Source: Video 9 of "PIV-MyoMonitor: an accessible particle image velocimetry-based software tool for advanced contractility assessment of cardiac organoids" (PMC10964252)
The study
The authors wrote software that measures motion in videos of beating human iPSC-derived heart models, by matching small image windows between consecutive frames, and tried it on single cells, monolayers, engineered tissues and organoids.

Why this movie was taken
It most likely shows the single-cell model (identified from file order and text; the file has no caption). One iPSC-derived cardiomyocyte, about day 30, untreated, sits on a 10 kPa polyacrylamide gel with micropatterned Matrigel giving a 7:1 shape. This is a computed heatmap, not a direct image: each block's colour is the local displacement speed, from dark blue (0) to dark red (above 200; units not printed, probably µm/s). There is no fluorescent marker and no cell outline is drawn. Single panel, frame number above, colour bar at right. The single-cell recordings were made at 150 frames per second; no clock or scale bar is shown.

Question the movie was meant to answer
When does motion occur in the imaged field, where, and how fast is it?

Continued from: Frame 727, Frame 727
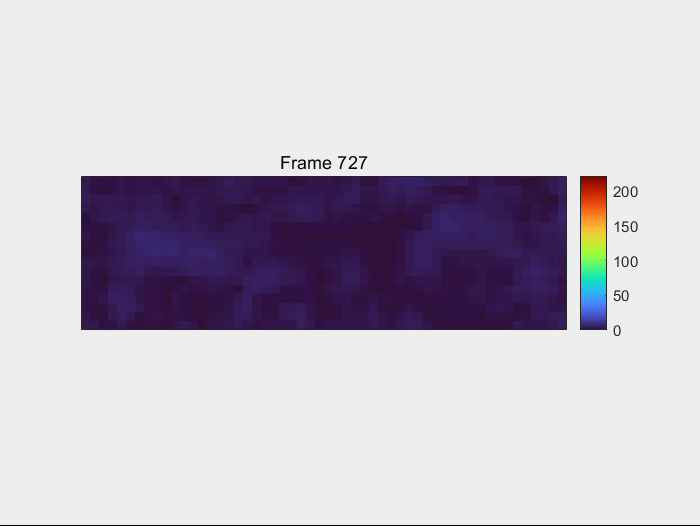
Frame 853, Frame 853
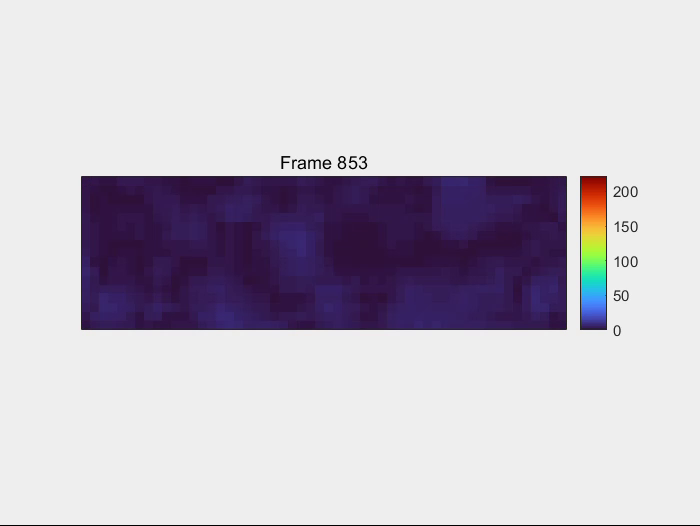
The cardiomyocyte stays mechanically at rest for a fourth long pause, about 0.84 s at 150 frames per second, with no paired motion at its ends. Speeds stay at or below about 20, so no beat of the usual 0.4 s occurred here. The cell has not fired early, and if the last interval repeats, the fifth beat should begin around frame 860. At 853 the weak patches, about 8, lie along the long edges and near the middle rather than as two end regions, so onset cannot be claimed.

At frame 749, isolated patches of about 13-16 appear, mostly toward one end and the margins, and are gone by 769. They are within the range of resting flicker, disconnected and partly at the field margins, where matching errors are common. A local calcium-driven twitch, or settling of cell or gel after the beat, is therefore not needed to explain them.

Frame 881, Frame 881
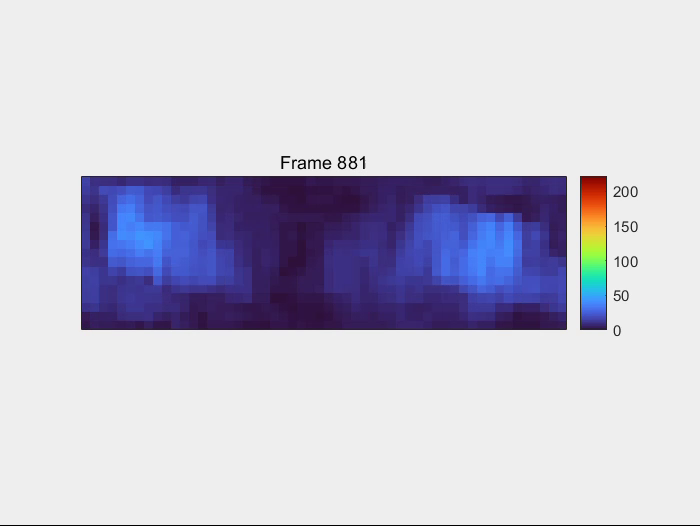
The cardiomyocyte has started its fifth beat, passed its fastest shortening and is slowing toward peak contraction. It is quiet at frame 857, both halves move by 859-861, and this onset comes about 1.29 s after the fourth, as predicted. Four intervals of 1.29-1.31 s mean a steady rhythm of about 46 beats per minute, which still fits either pacing or the cell's own pacemaker.

One end reads about 80 at 867 and 105 at 873, then halves by 877, while the other end holds near 45-60 before both fall to about 40 at 881. The brief high reading should not be taken as a sharper burst of force: in the matching bright-field recording both ends close in at the same steady speed through these frames. The still zone shifts from beside the nucleus across the middle mostly between 861 and 873, then stays put; the bright-field recording shows this too, so the inner balance of pull does change as force rises.

Near-stillness at reversal has not appeared; earlier timing puts it around frames 893-897.

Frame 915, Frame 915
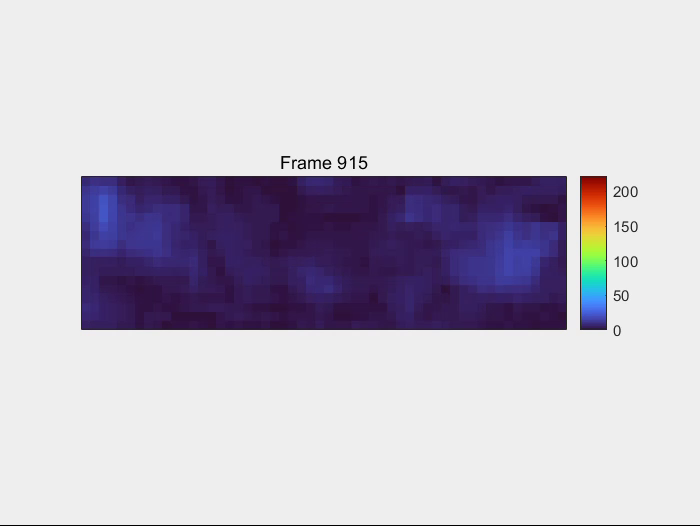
The cardiomyocyte reaches peak shortening in its fifth beat, reverses and re-lengthens almost fully. Its ends slow from about 40 at frame 881 to near-stillness at 893-895, inside the predicted window. They stir at about 15 by 897 and reach about 200 and 175 by 905, then fall to about 150 by 909 and about 15-20 by 915. Re-lengthening takes about 0.15 s and the beat nearly 0.4 s, so calcium removal and recoil probably remain as reproducible as before.

At 895 the inner cell, away from the nucleus, moves at about 5 while both ends are slower, and in the matching bright-field recording it is already lengthening while the ends creep in. Motion at 897 is weak but reaches well into the inner cell, whereas by 909 the fast regions have shrunk toward the tips. Lengthening again starts in inner segments and ends near the tips, perhaps as sarcomeres yield in sequence.

The end that reads faster in shortening also reads faster here. In the bright-field recording, however, both ends recoil at nearly the same speed and return over similar distances, so neither larger stored strain nor weaker anchorage at one end is needed.

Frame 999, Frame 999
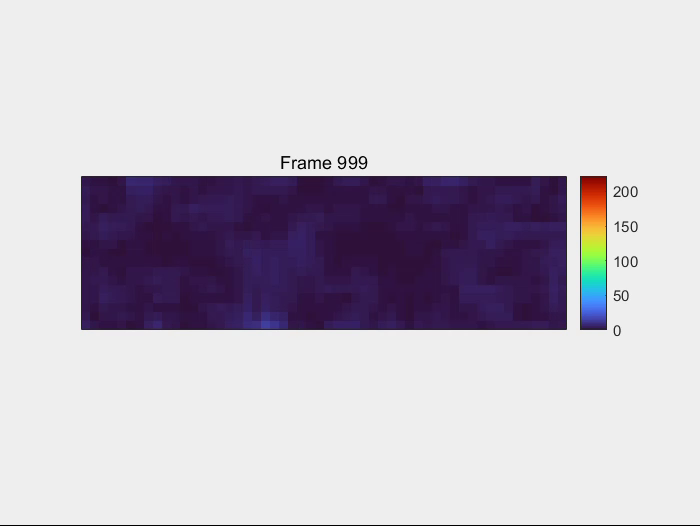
The cardiomyocyte completes its fifth beat and stays mechanically at rest. The residual motion of about 15-20 at both ends at frame 915 is gone by 921, with no rebound, and no paired motion returns through 999. This quiet lasts about 0.5 s at 150 frames per second, long enough that a usual 0.4 s beat would have shown.

Only about 0.93 s has passed since the fifth onset, so the cell is not late: the steady rhythm predicts a sixth beat around frames 1052-1056. During such pauses, heart cells generally keep cytosolic calcium low while the sarcoplasmic reticulum stays loaded; neither is visible here.

At 943, about 0.17 s after relaxation ended, the cell shows only faint flicker of about 9, so there is no sign of slow settling or an aftercontraction. The patch of about 13 on one long edge at 999 is isolated and within resting flicker.

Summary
The system is one human iPSC-derived cardiomyocyte, elongated on a soft gel; a matching bright-field recording shows the same cell and the same beats. In such cells, an action potential triggers calcium release, myosin shortens the sarcomeres, and the ends pull inward. As calcium is cleared, the strained gel and titin help the cell re-lengthen.

The map shows five similar beats. At 150 frames per second, they start at about 0.5, 1.8, 3.1, 4.4 and 5.7 s, or about 46 beats per minute, with intervals of 1.29–1.31 s. In each, both ends move together around a nearly still zone near the middle, peak at 80–105 at the faster-reading end, then slow (frames 299, 497). After near-stillness of the ends at about 0.24 s, a second, faster surge is re-lengthening (frame 707) and peaks at about 165 to over 200. Each beat lasts about 0.4 s, followed by about 0.9 s of rest; the last rest continues to the end at 6.7 s (frame 999). The steady repetition suggests reproducible calcium cycling, though calcium was not measured, and whether the cell is paced or spontaneous is unknown.

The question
The movie answers this partly. When is clear: five paired surges, with coherent onsets near frames 79, 273, 469, 665 and 859, and rest at 139–265, 335–461, 527–653, 727–853 and 929–999. Where is fairly clear: motion is fastest toward both ends and least near the middle (299, 497, 707), but no cell outline separates cell from gel. How fast is clear only in relative terms: shortening peaks at 80–105 and re-lengthening at about 165 to over 200 (321, 905), with units unprinted and some peaks possibly missed between sampled frames. The map also seems to under-read shortening: summed shortening speed is only about 70–90% of summed re-lengthening speed near the ends, although the cell returns to its starting length. Speed lacks direction, but the bright-field recording shows the ends moving inward in the first surge of each beat and outward in the second.

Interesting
First, the cell re-lengthens about twice as fast as it shortens, in the map and in the bright-field recording. Elastic recoil from gel and titin could drive this once cross-bridges detach. Other iPSC-derived cardiomyocytes also show the bias: their single sarcomeres extend 29–38% faster than they contract (PMC13574337). I am confident in the speed difference, moderately in the cause. Softer and stiffer gels, with calcium imaging, would test recoil.

Second, re-lengthening begins in inner segments, while the ends are still finishing their inward motion, and then concentrates toward the tips (701–713, 895–909). The bright-field recording shows the same sequence in all five beats, so I am fairly confident in the pattern. The cause is open. In isolated myofibrils a few weaker sarcomeres give first (PMC7932984), but in iPSC-derived cardiomyocytes such yielding was found to be largely random (PMC13574337); a sequence that repeats in the same place suggests something lasting, such as load or structure along the cell. High-speed imaging of labelled Z-discs would test it.

Third, the still zone begins each surge beside the nucleus and drifts across the middle, in shortening and again in re-lengthening. The map also reads one end faster in every shortening, but both ends move at nearly equal speed and over similar distances in the bright-field recording, so that difference is probably uneven window matching, not stronger myofibrils or weaker anchorage. I am confident in the drift, fairly confident that the end difference is not biological, and unsure why the drift occurs. Traction-force mapping with local calcium imaging in the same cell would test whether activation timing shifts the balance of pull.

